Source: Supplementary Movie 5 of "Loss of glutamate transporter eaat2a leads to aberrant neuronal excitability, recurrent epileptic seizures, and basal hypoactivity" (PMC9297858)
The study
EAAT2a is a glutamate transporter found mainly on astroglia, where it removes glutamate released at synapses. The authors made zebrafish lacking it (eaat2a−/−) and test how neuronal and astroglial activity in the larval brain is affected.

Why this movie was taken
It records glial calcium in one eaat2a−/− larva, 5 days post fertilization; a separate movie shows a heterozygous sibling. GCaMP6s is expressed under the glial promoter gfap (Tg(gfap:Gal4)nw7;Tg(UAS:GCaMP6s)) and is shown in grey; brighter means higher calcium. The larva was paralysed with α-bungarotoxin and held in agarose, and activity was recorded without a stimulus. Single two-photon plane, one panel, aimed at glia near the telencephalon/anterior thalamus boundary; regions are not labelled. Acquired at 24 Hz, played at 8.22 times real time. The printed clock runs from 00:00:00 to 04:27:01, read here as min:s:hundredths, so about 2 s between frames. No scale bar.

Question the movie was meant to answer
Does glial calcium change over the recording in this mutant, and if so when, where and for how long?

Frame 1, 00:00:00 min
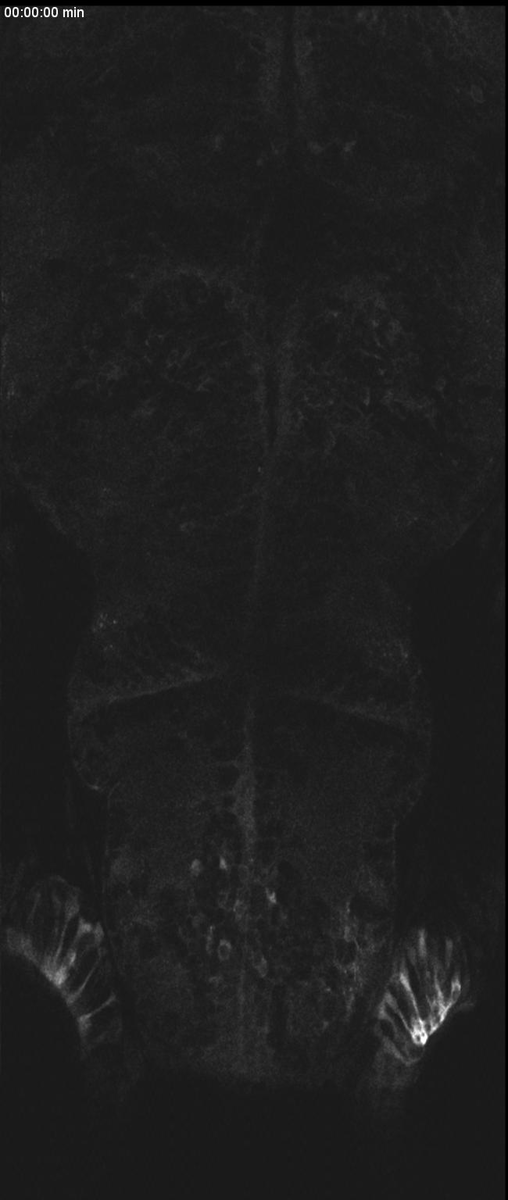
The cells being filmed are radial astroglia, which in larval zebrafish do much of the work of mammalian astrocytes. Their bodies sit along the brain ventricles and midline, and their processes run outward through the neuropil, where they take up transmitter and potassium. EAAT2a normally uses the sodium gradient to pull synaptic glutamate into these cells. Without it, glutamate should linger and spread, exciting neurons and possibly glial receptors too. Glial calcium, known from other work to rise through receptor-triggered store release or calcium entry, would report such a load. GCaMP6s therefore tests whether this unstimulated mutant brain stays stable or breaks into large glial events; it does not show neuronal firing directly.

At the start the glial network is quiet. GCaMP6s is barely above background through most of the brain, with faint signal along the midline, in scattered fine processes, and along two oblique bands that probably mark the telencephalon/anterior thalamus boundary. A few rounded cells in the presumed telencephalon are slightly brighter. The brightest cells, fanned out in the paired structures flanking it, are probably in the olfactory pits, placing the nose at this end. One frame cannot separate high resting calcium there from strong reporter expression, nor low calcium elsewhere from weak expression.

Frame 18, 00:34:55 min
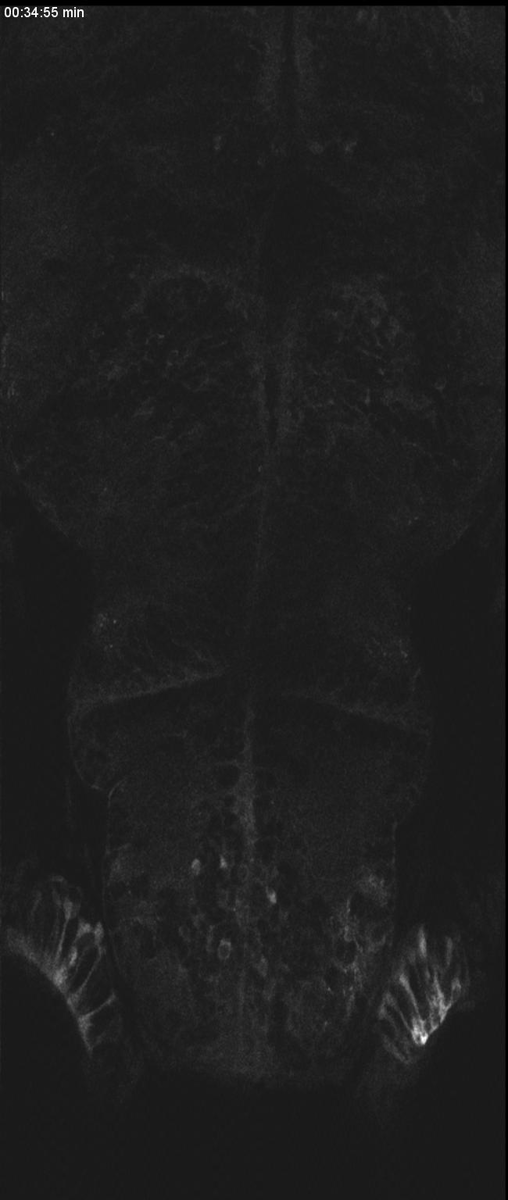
The glial network stays largely quiet for this first half minute: without EAAT2a, the mutant's astroglia do not show constantly surging calcium. GCaMP6s remains near background along the midline, at the presumed telencephalon/anterior thalamus boundary and in the neuropil behind it, so basal glutamate handling is apparently adequate at rest, probably through other transporters. Low calcium here does not exclude raised glutamate below the level that triggers a glial response.

The exception is the telencephalon. A small neuropil patch at its lateral edge flashes at about 12, 21 and 33 s, each flash rising within a few seconds and largely fading over the next several. The matching patch on the other side brightens weakly at the same moments, and near 0:19 the neuropil of both hemispheres lifts slightly. Two-sided timing argues against a focus shift and suggests shared neuronal input. Fine astroglial processes could be responding to it, but away from the ventricles this reporter line also overlaps with neurons (PMC6707163), so neurites may carry the signal. One cell-sized spot near the olfactory end also rises at about 0:23 and fades slowly. The cells of one presumed olfactory pit dim by about a quarter while the other pit holds, perhaps from a slight focus change.

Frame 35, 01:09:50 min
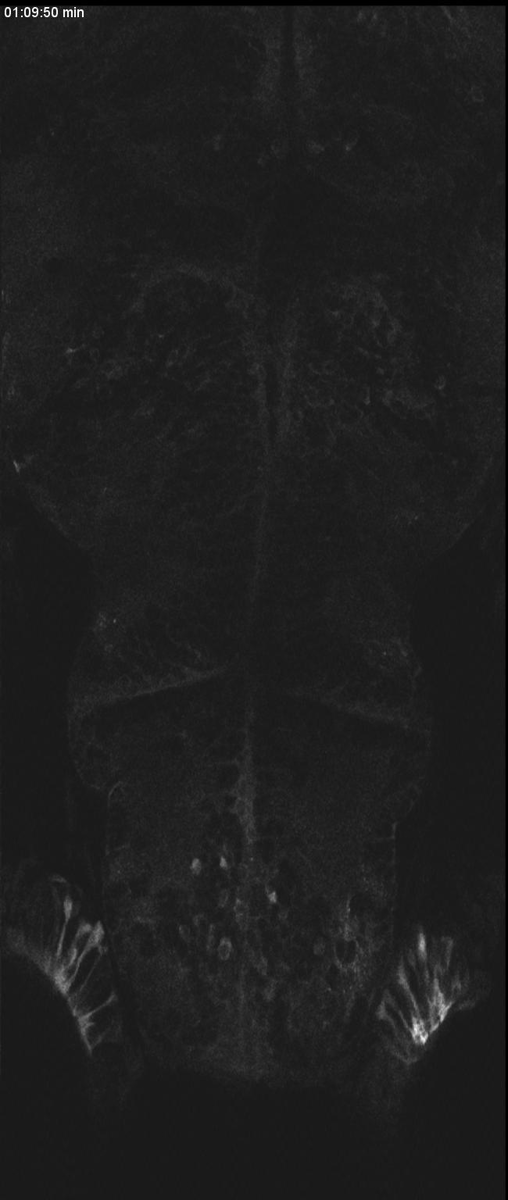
The astroglial network stays quiet past the first minute, while the telencephalon keeps producing small, brief pulses. Its lateral patch brightens weakly again around 0:51-0:55. At about 1:00 a broader pulse lifts GCaMP6s in the neuropil of both hemispheres, by roughly a third above its resting signal on one side and less on the other, and fades within several seconds. During it, fine processes wrapping a dark, cell-sized profile, probably an unlabelled neuron, stand out and then partly fade. Because both sides take part and the midbrain neuropil does not, this looks like activity shared across the telencephalon rather than calcium passed along one chain of glia; it could lie in neurites or in fine astroglial processes.

Two small foci also appear at the lateral margin of the broad region behind the boundary, probably midbrain, on one side. One switches on abruptly at about 0:55; the other creeps up and steps higher near 1:08. Both are still visible now. They could be calcium rises in single astroglial processes or endfeet, although slight focus drift could also bring bright processes into the plane.

Neither the midline nor the boundary bands follow. Loss of EAAT2a therefore still leaves these events small and self-limiting, and nothing here shows they are precursors of a larger one.

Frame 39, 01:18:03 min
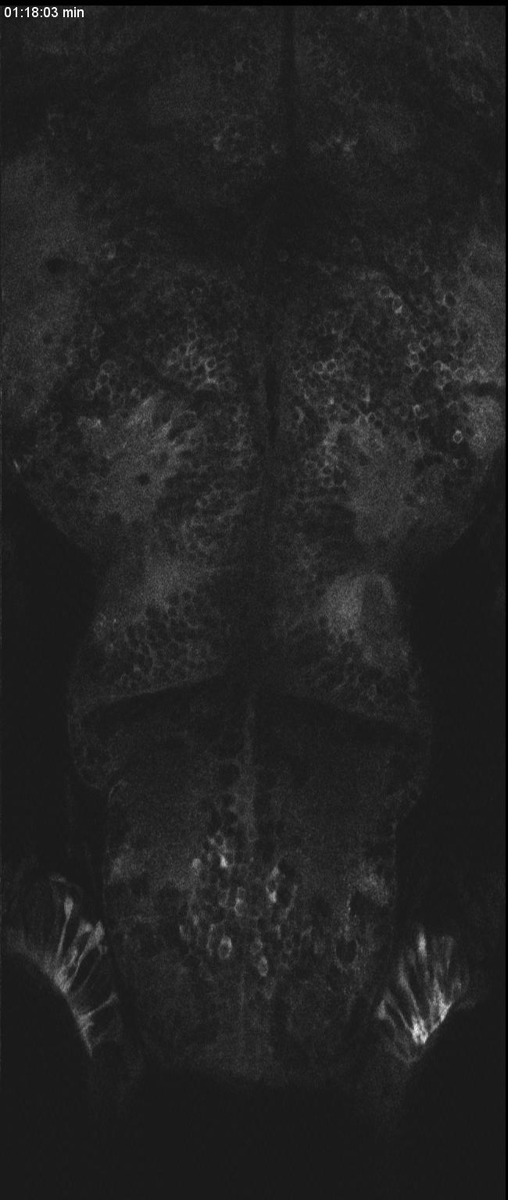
The mutant's quiet state gives way to a widespread calcium surge, and its first sign is one-sided. At about 1:14 the lateral telencephalic patches flash once more. At 1:16 GCaMP6s rises in neuropil at the lateral margin of the presumed midbrain on one side only, with a trace in the thalamic neuropil of the same side. By 1:18 the rise is bilateral, filling neuropil patches across the presumed midbrain and thalamus, with fainter honeycomb rings around dark, cell-sized centres; the side that led is brighter. Telencephalic cells near the midline also brighten, while the rear of the brain responds weakly. The midline and boundary bands do not join in.

Because the neuropil leads and both sides follow within about 2 s, this is probably a neuronal discharge that begins in one lateral midbrain region and crosses through commissural connections, though activity above or below this plane could have started earlier. It would release glutamate and potassium that glia without EAAT2a clear poorly. The rings lie away from the ventricles, where this reporter line overlaps with neurons (PMC6707163), so much of this signal may be neuronal rather than glial.

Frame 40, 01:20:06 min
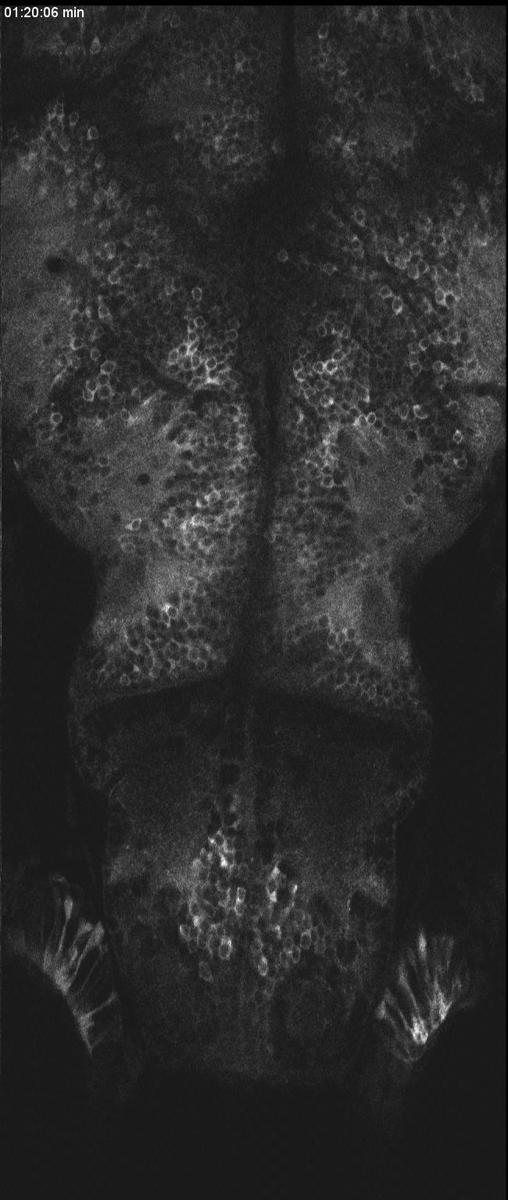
The surge is still recruiting, and cell bodies now catch up with neuropil. At 1:18 GCaMP6s in the midbrain and thalamic neuropil had already made roughly half of its first rise, but the packed rings only about a fifth; within 2 s the rings brighten across the presumed midbrain and thalamus on both sides. The rear brain shows the same sequence on the same schedule, neuropil first and cells next, so its weak signal at 1:18 is better read as a smaller response than as late arrival. Medial telencephalic cells strengthen, while most of the surrounding neuropil rises little.

Neuropil-before-soma order fits excitation arriving through axons and dendrites and then filling neuronal cell bodies, although calcium and GCaMP6s can also simply rise more slowly in somata. The rings look like cytoplasm around GCaMP6s-free nuclei, so many could be neurons or immature cells carrying the reporter, and this phase probably shows much of the neuronal discharge itself. The ventricular midline and boundary bands, where radial astroglia are most securely placed, remain dark. A major astroglial response has therefore not begun, even though synchronous firing should already be releasing glutamate and potassium that EAAT2a-deficient astroglia clear poorly.

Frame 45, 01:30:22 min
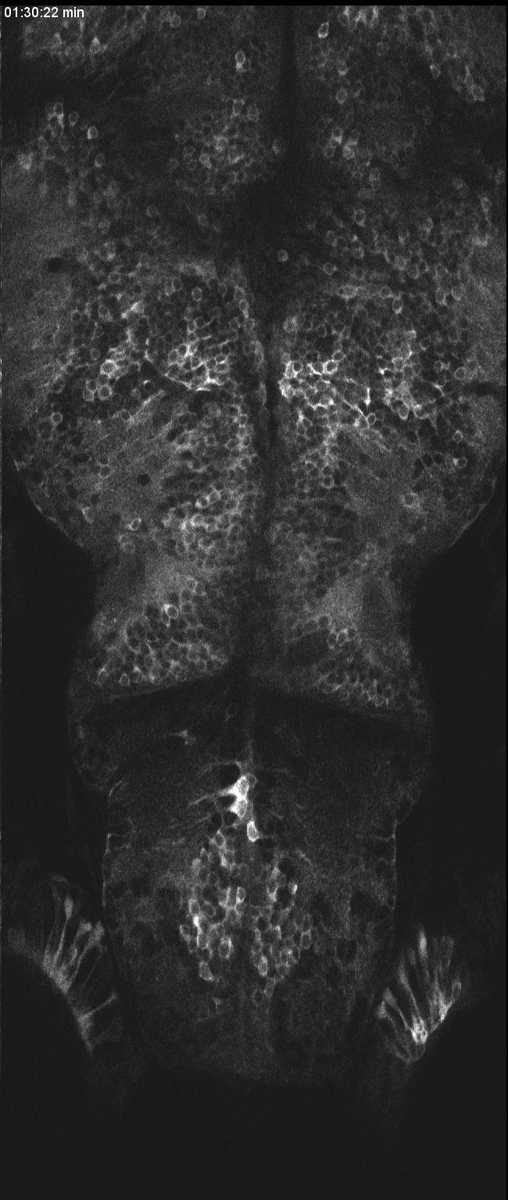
Astroglia are now joining the event several seconds behind the first surge. In the medial telencephalon, just in front of the boundary, a branched cell shows faint GCaMP6s at 1:24, is bright by 1:26 and keeps strengthening, while a neighbour follows and fine processes fan out sideways. Its shape fits an astroglial cell far better than the round, packed rings do. From about 1:26, thin strands between midbrain and thalamic cell bodies brighten on both sides, followed by the ventricular lining at the midline and the outer brain margin, where radial glial bodies and endfeet would lie.

Meanwhile diffuse neuropil signal fades modestly, especially laterally, although many rings persist. This order supports reading the first surge as largely neuronal. The ventricular cells are the safest glial signal here, because in this line the ventricular midline was found free of neuronal overlap (PMC6707163). Their 6–8 s lag suggests that glutamate and potassium, poorly cleared without EAAT2a, build up and trigger slower receptor-driven store release in glia, but noradrenaline could contribute. The boundary bands remain mostly dark.

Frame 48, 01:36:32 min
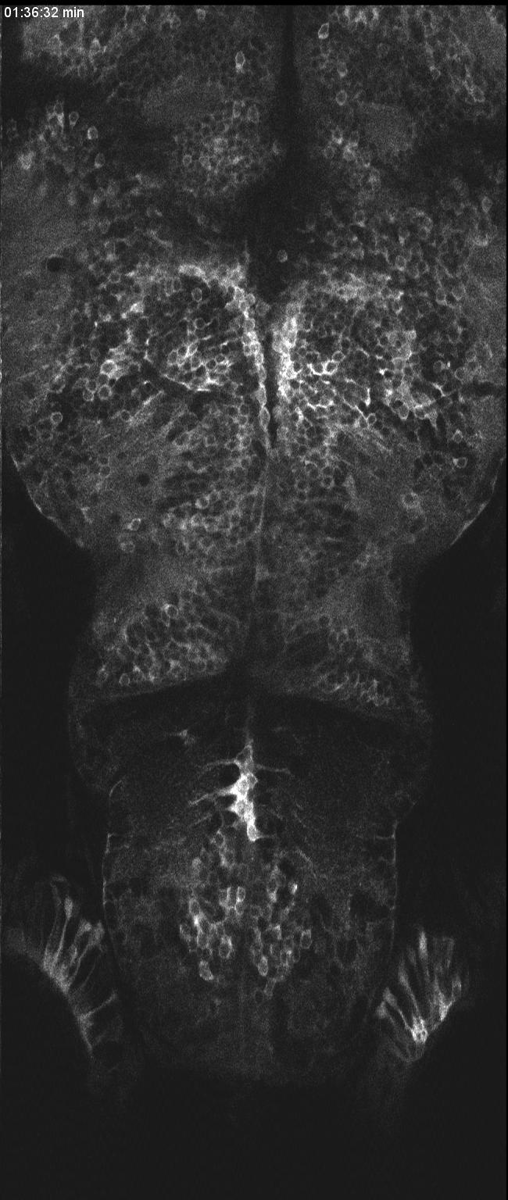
Calcium is now rising through the radial astroglia lining the ventricle, while much of the earlier neuronal-looking activity subsides. On both sides of the presumed thalamic/midbrain midline, contiguous cells brighten steadily from 1:30 to 1:36, more than doubling their signal. The active stretch extends rearward and curves around the medial rear edge of these cell masses, and by 1:36 a faint midline strand also reaches toward the telencephalon. The branched telencephalic cell and its neighbour merge into one bright midline column with longer processes.

Meanwhile many packed rings dim, and so does neuropil toward the boundary, although strands between cell bodies stay bright. The rear brain does the opposite: its neuropil and cells, which had levelled off after the first surge, climb again, and lateral midbrain neuropil edges up. Two processes therefore seem to run together, a glial rise along the ventricle and a renewed rise starting at the rear. Opposite changes in neighbouring regions argue against a focus shift. Glial spread over seconds suggests store release passed between astroglia, perhaps through gap junctions or ATP, but staggered responses to uncleared glutamate and potassium would look similar. The boundary bands remain mostly dark.

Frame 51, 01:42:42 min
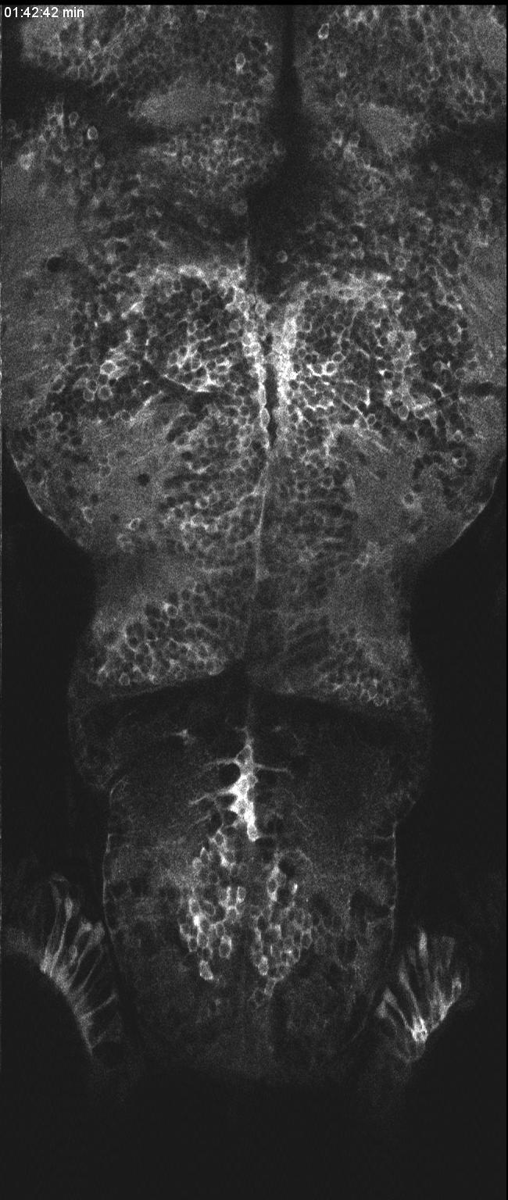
The glial phase is still growing, and a second rise is advancing forward through the brain from the rear. Astroglial-looking cells along the ventricle keep gaining calcium, by nearly a third between 1:36 and 1:42, with the largest relative gain in the stretch nearest the thalamus; the midline telencephalic column gains a little and a thin midline strand becomes clearer, suggesting that radial processes there are being recruited too.

At the same time GCaMP6s in the rear-brain neuropil climbs to about twice its first-surge level and begins to level off. Midbrain neuropil on both sides turns upward a few seconds later and by 1:42 already exceeds its first peak, while neuropil just behind the boundary only starts to recover. Medial telencephalic cells also brighten again, and packed rings in the rear and midbrain rise modestly rather than fade. This back-to-front timing suggests a renewed wave of excitation, perhaps sustained by glutamate and potassium left uncleared by the first surge; calcium filling fine astroglial processes could add to it, and GCaMP6s cannot separate these here.

The ventricular cleft narrows at its upper end as its lining brightens, so slight tissue movement may contribute to local changes. The boundary bands remain dark.

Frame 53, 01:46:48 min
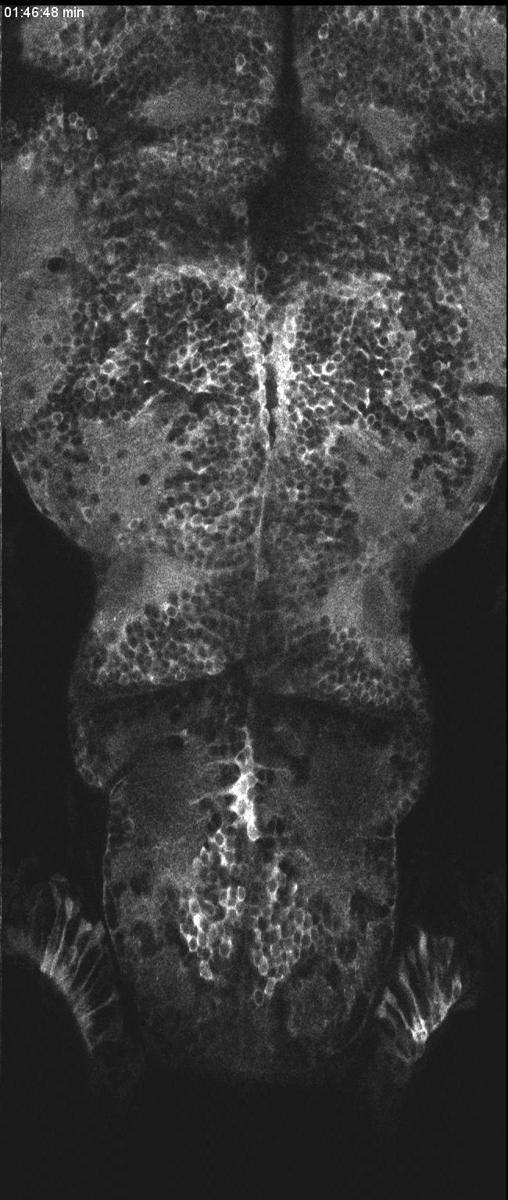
The second rise now sweeps through the neuropil behind the boundary and enters the telencephalon. In neuropil just behind the telencephalic boundary, GCaMP6s roughly doubles on both sides between 1:42 and 1:46, around darker cores that may be fibre tracts with little reporter or little calcium change. Midbrain neuropil peaks by 1:44–1:46, a few seconds after the rear brain levelled off, and by 1:46 telencephalic neuropil has risen well above its earlier level. Neighbouring rings gain much less.

The two sides climb together within about 4 s, too fast and too symmetrical for noise or a local focus shift. I favour a second bout of excitation in reporter-carrying axons and dendrites travelling from rear to front. A spreading depolarization, a slow wave of extreme neuronal depolarization that can be induced in zebrafish tectum (PMC12540463), is one possible form of it, but only electrical recording could show that. Calcium entering fine outer processes of radial astroglia, near synapses where glutamate would linger without EAAT2a, may contribute.

Ventricular astroglia and the telencephalic column continue to brighten, so the secure glial response is not yet recovering. The boundary bands remain dark.

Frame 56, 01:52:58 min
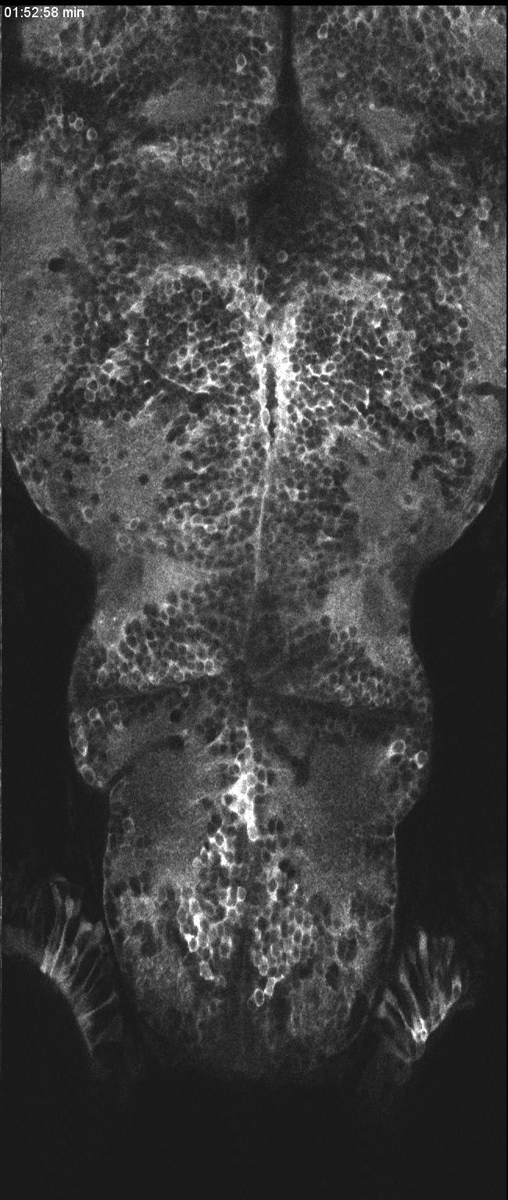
The second rise is now crossing the telencephalon, about 30 s after the surge began behind it. GCaMP6s climbs in its neuropil almost equally on both sides, spreading toward the olfactory end, and unlabelled cell bodies stand out as dark profiles against it. Midbrain and thalamic neuropil have levelled off, so the leading edge of this wave has moved forward while the tissue behind it stays active. Fine processes around the midline column outline more neighbouring cells, which fits astroglial recruitment, but the broad neuropil rise could equally lie in reporter-carrying neurites, and its matched timing on the two sides favours neurites.

A different response appears at the lateral margins just in front of the boundary. A few rounded cells brighten on both sides from about 1:47–1:51, and by 1:52 some on one side have jumped abruptly. Their shape and speed suggest neurons being excited late, perhaps by glutamate or potassium that accumulates without EAAT2a, though their identity is uncertain.

Ventricular astroglia and the column are still gaining calcium, so the glial phase continues to build alongside this wave. The boundary bands are mostly dark, with the first faint signal along their edges.

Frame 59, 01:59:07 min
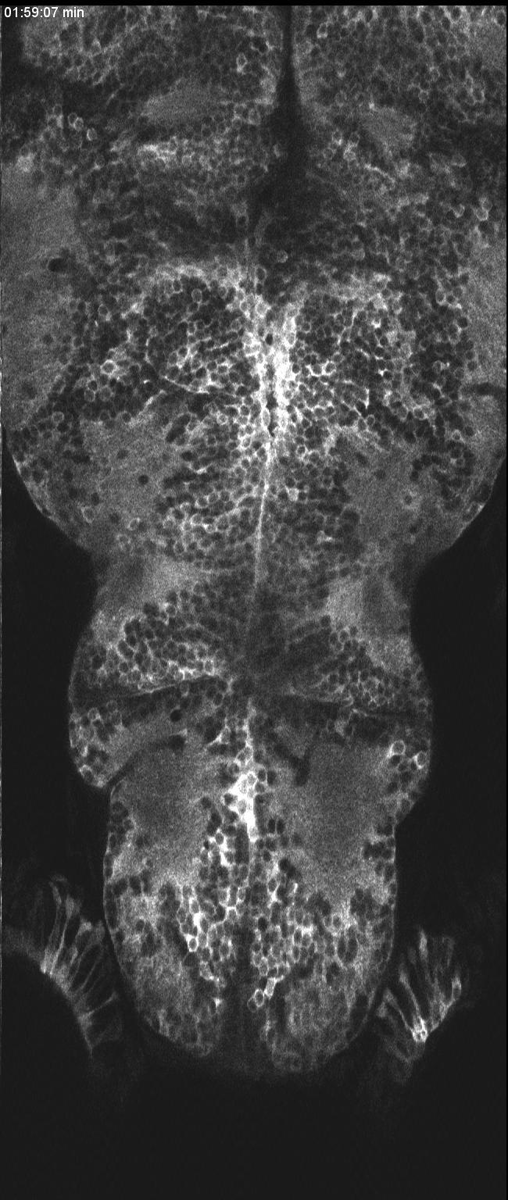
The telencephalon is still being recruited, and calcium now reaches its olfactory end, probably the olfactory bulbs. GCaMP6s in neuropil there climbs by well over half since 1:53 on both sides, and signal fills the gaps between medial cells until they form a continuous mesh around dark profiles. That pattern fits fine astroglial processes wrapping neurons, although reporter-carrying neurites remain possible. A stripe along the midline near the front stays dark between the two bright hemispheres. It carried faint reporter signal at rest, so it probably contains reporter-bearing tissue that has not yet responded rather than an empty gap.

The rounded cells at the lateral margins stay bright instead of flickering off, as their surrounding neuropil rises too. If they are neurons, they are held excited for seconds, as expected where glutamate or potassium is poorly cleared.

Ventricular astroglia keep brightening and the midline strand strengthens. The ventricular cleft narrows further, but the telencephalon's outline does not widen, so general swelling is not evident. Thin lines brighten along the edges of the boundary bands, perhaps the first glial processes recruited there, though their cores stay dark. Forty seconds in, glial calcium shows no recovery.

